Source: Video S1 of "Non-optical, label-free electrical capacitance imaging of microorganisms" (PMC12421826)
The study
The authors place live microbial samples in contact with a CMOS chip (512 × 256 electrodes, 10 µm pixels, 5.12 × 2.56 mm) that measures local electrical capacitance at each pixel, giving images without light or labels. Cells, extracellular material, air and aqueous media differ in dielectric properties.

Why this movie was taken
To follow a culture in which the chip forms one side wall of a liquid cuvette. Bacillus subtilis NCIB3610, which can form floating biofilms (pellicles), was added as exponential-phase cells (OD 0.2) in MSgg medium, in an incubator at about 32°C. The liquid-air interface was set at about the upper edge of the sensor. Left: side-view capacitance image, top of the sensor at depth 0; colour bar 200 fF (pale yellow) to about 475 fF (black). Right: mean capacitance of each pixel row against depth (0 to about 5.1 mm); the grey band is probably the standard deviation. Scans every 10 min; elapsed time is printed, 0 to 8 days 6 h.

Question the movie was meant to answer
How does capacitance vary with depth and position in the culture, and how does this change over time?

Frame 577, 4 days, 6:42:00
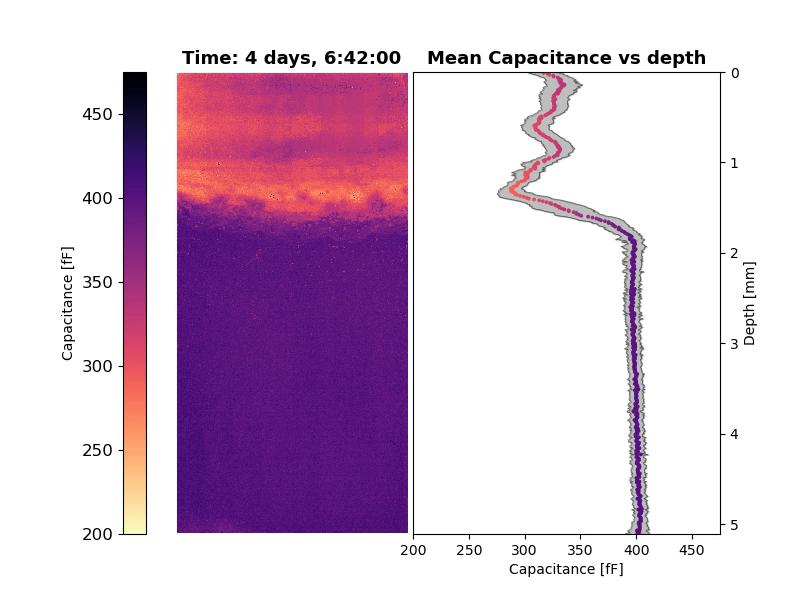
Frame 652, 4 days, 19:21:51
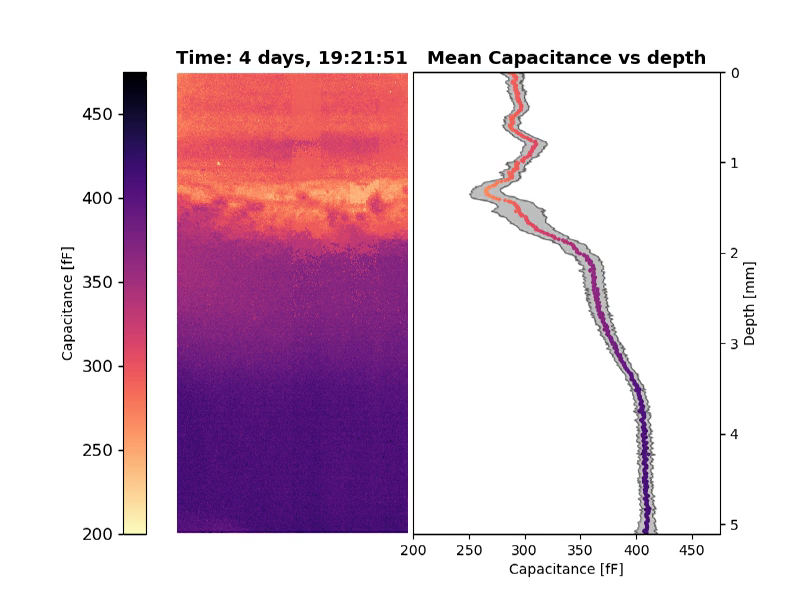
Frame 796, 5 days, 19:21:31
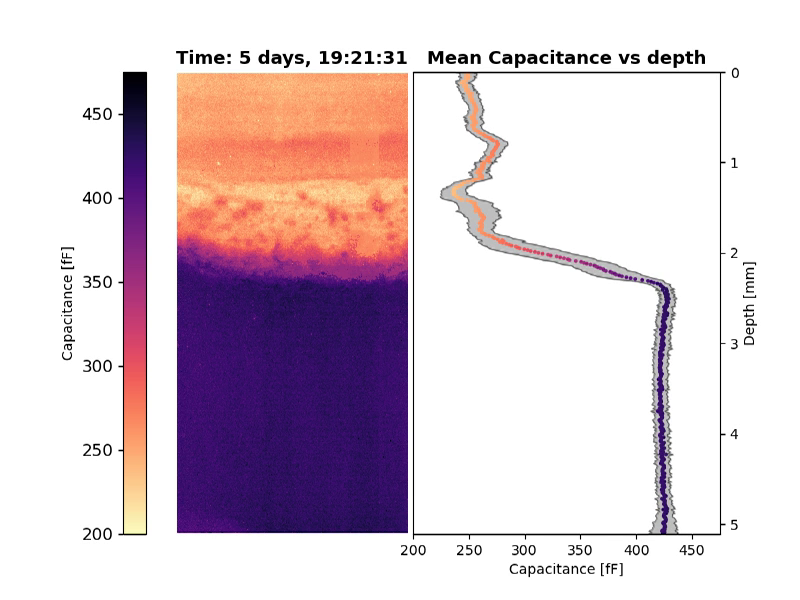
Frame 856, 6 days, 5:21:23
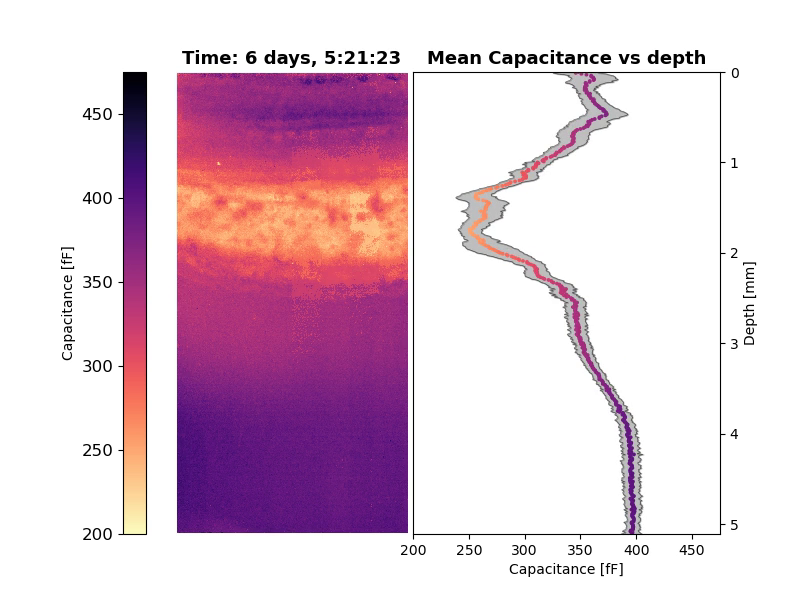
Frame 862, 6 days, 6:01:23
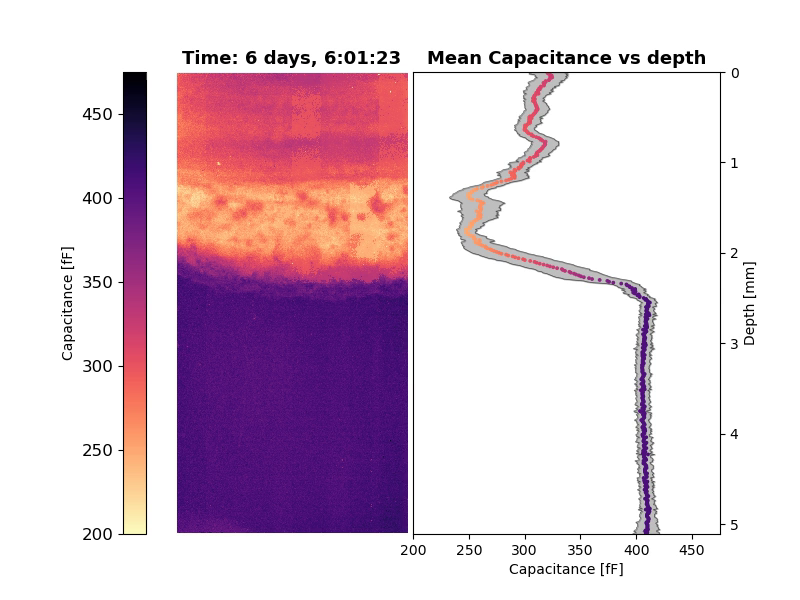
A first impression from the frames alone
Film advance seems to resume at about the same elapsed hour on four successive days. Seen, mainly from the timings in my notes: on day 4 the margin nearly halts until about 16:00 and then moves. On day 5 it creeps until about 16:00 and then covers nearly half its daily distance. On day 6 it gains little from 9:00 to 16:00, then about 0.18 mm by 23:20. On day 7 it waits until about 18:00. Random pinning and slipping of a drying edge need not keep a roughly 24 h phase. Inference: the likeliest cause is a daily cycle of room or incubator temperature, humidity or door opening that changes evaporation. A biological rhythm is a long shot, but established work reports circadian behaviour in B. subtilis biofilm populations, so it is worth excluding. Against it: only four cycles, and day 4 also has an earlier burst.

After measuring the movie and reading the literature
Biofilm edge moves in bursts; daily rhythm unproven
In the one movie available, the lower edge of a Bacillus subtilis pellicle moved down a chip in ten bursts; those on the last three days favour the same third of the day, but the fourth claimed day and the day before it do not, so a daily rhythm is suggestive at best.

What the claim needs, and this study cannot give, is replicate or staggered cultures, sterile medium, and a temperature and humidity log. There is one culture and one movie.

The stop-and-go descent of the pellicle's lower edge is seen. I turned each decoded scan into capacitance and followed the edge by fixed and medium-referenced contours; the printed profile agrees at 14 of 14 times. Ten bursts follow hour 60. The left, middle and right thirds show 9, 10 and 10 of them, so a readout stripe, the artefact shown in Fig. S2, is not the cause. Two of the ten are no faster than noise on a steady advance could give.

The shared hour holds on 3 of 4 claimed days. Elapsed hours 16-24 carry 0.67, 0.67 and 0.65 of the movement on days 5-7, but 0.34 on day 4, which is chance, and 0.10 on day 3. The main late bursts also slip later: 18, 20.5 and 22.5 h.

The statistics disagree. A 24 h wave is not significant (p about 0.15 from 103 h, 0.66 from 54 h), although the test finds most simulated daily bursts. The intervals run from 5 to 26.5 h. Against my reading, the three-day alignment is unlikely by chance if the days are chosen afterwards (p = 0.00025), and stays at 0.013-0.043 when any three consecutive 24 h cycles are allowed. It weakens to 0.07-0.18 when other periods are allowed, and the left third and the 340 fF contour are not significant. I call it suggestive, not shown.

The cause is untested. The cuvette was sealed and in an incubator set to 30 C, and the medium's capacitance has no distinct daily component after 104 h, but that is an uncalibrated thermometer; the upper film does give a 24 h fit, which I attribute to relaxation after disturbances. Such disturbances precede 3 of 10 bursts, no more than chance would give (p = 0.22). Part of the 340 fF trace, near 145 h, is a medium shift, and a 7 h recording gap precedes the early day-4 burst.

Floating B. subtilis biofilms have reporter rhythms of 26-31 h. A 29 h component is nominally significant here in one of two windows. With one culture I give a clock 4%.

The source plots this edge as area in Fig. 6C, where steps are visible, and calls the growth steady. Fig. S8 shows bands that cannot be timed. What remains new is only the burst timing in one culture.

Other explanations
1. Daily room or incubator cycle changing evaporation or growth (about 25%). For: days 5-7, and the permissive alignment tests above. Against: sealed cuvette in an incubator set to 30 C; the medium's capacitance has a 24 h component of only 0.5-0.7 fF after 104 h (R2 0.04), no larger than at neighbouring periods. That proxy was never calibrated against temperature and says nothing of humidity, so this is weak evidence. The upper film does show a 24 h fit of 3.9 fF (R2 0.56) at 104-143 h and 1.3 fF (R2 0.33) at 158-198 h, which I read as relaxation after disturbances (inference).
2. B. subtilis circadian clock (about 4%). For: reporter rhythms of 26 and 31 h in unentrained wild isolates forming floating biofilm; best period over 54-198 h here is 29 h, max-scan p 0.04. Against: only one of two windows, uncorrected, and 12 h wins in the other; no clock output or second culture measured.
3. Handling or instrument disturbance as trigger (about 10%). 3 of 6 abrupt upper-film rises are followed within 4 h by a burst, and 3 of 10 bursts have such a precursor; chance gives this with p = 0.22, so not supported.
4. Readout or contour artefact making all bursts (under 3%). Against: three thirds, several contours and the printed profile agree. It does explain the 145 h step at 340 fF.

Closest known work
Nearest for the motion: PMC12421826 (source, opened): same margin plotted as area; the steps are drawn but called steady.
Nearest for the rhythm: PMC10403212 (opened in part): B. subtilis clock reporters in floating biofilms, constant dark, periods 25.98 and 30.93 h. It measures reporters, not edge advance.
PMC9426452 (opened in part): daily rings in colonies; driven and free-running rhythms must be separated.
PMC9426528 (opened in part): P. aeruginosa dye rings under light or temperature cycles as small as +/-1 C, not under constant conditions; other species and readout.
PMC9005697 (opened in part): pellicle development in MSgg over 64.5 h; no stepwise margin found in the passages read.
PMC4667246 (abstract opening only): stick-slip of evaporating contact lines.
Left as new: only the burst timings in one culture.

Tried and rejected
340 fF as sole measure (moves with medium capacitance, 145-150 h). Maximum-gradient margin (jumps between two edges). Medium capacitance as thermometer (no distinct 24 h signal, uncalibrated). Disturbances as triggers (3 of 6, p 0.22). Correlation of speed with medium (0.37) or film change (-0.42): smoothed and autocorrelated, and the contour is medium-referenced, so not used. Tracking before about 54 h (contour jumps). Band spacing in Fig. S8 (cannot be timed). My own earlier wording that days 5-7 align 'by chance' was too strong: checks gave p from 0.00025 (post hoc) to 0.015-0.04 (less selective). One script failed and was rerun.

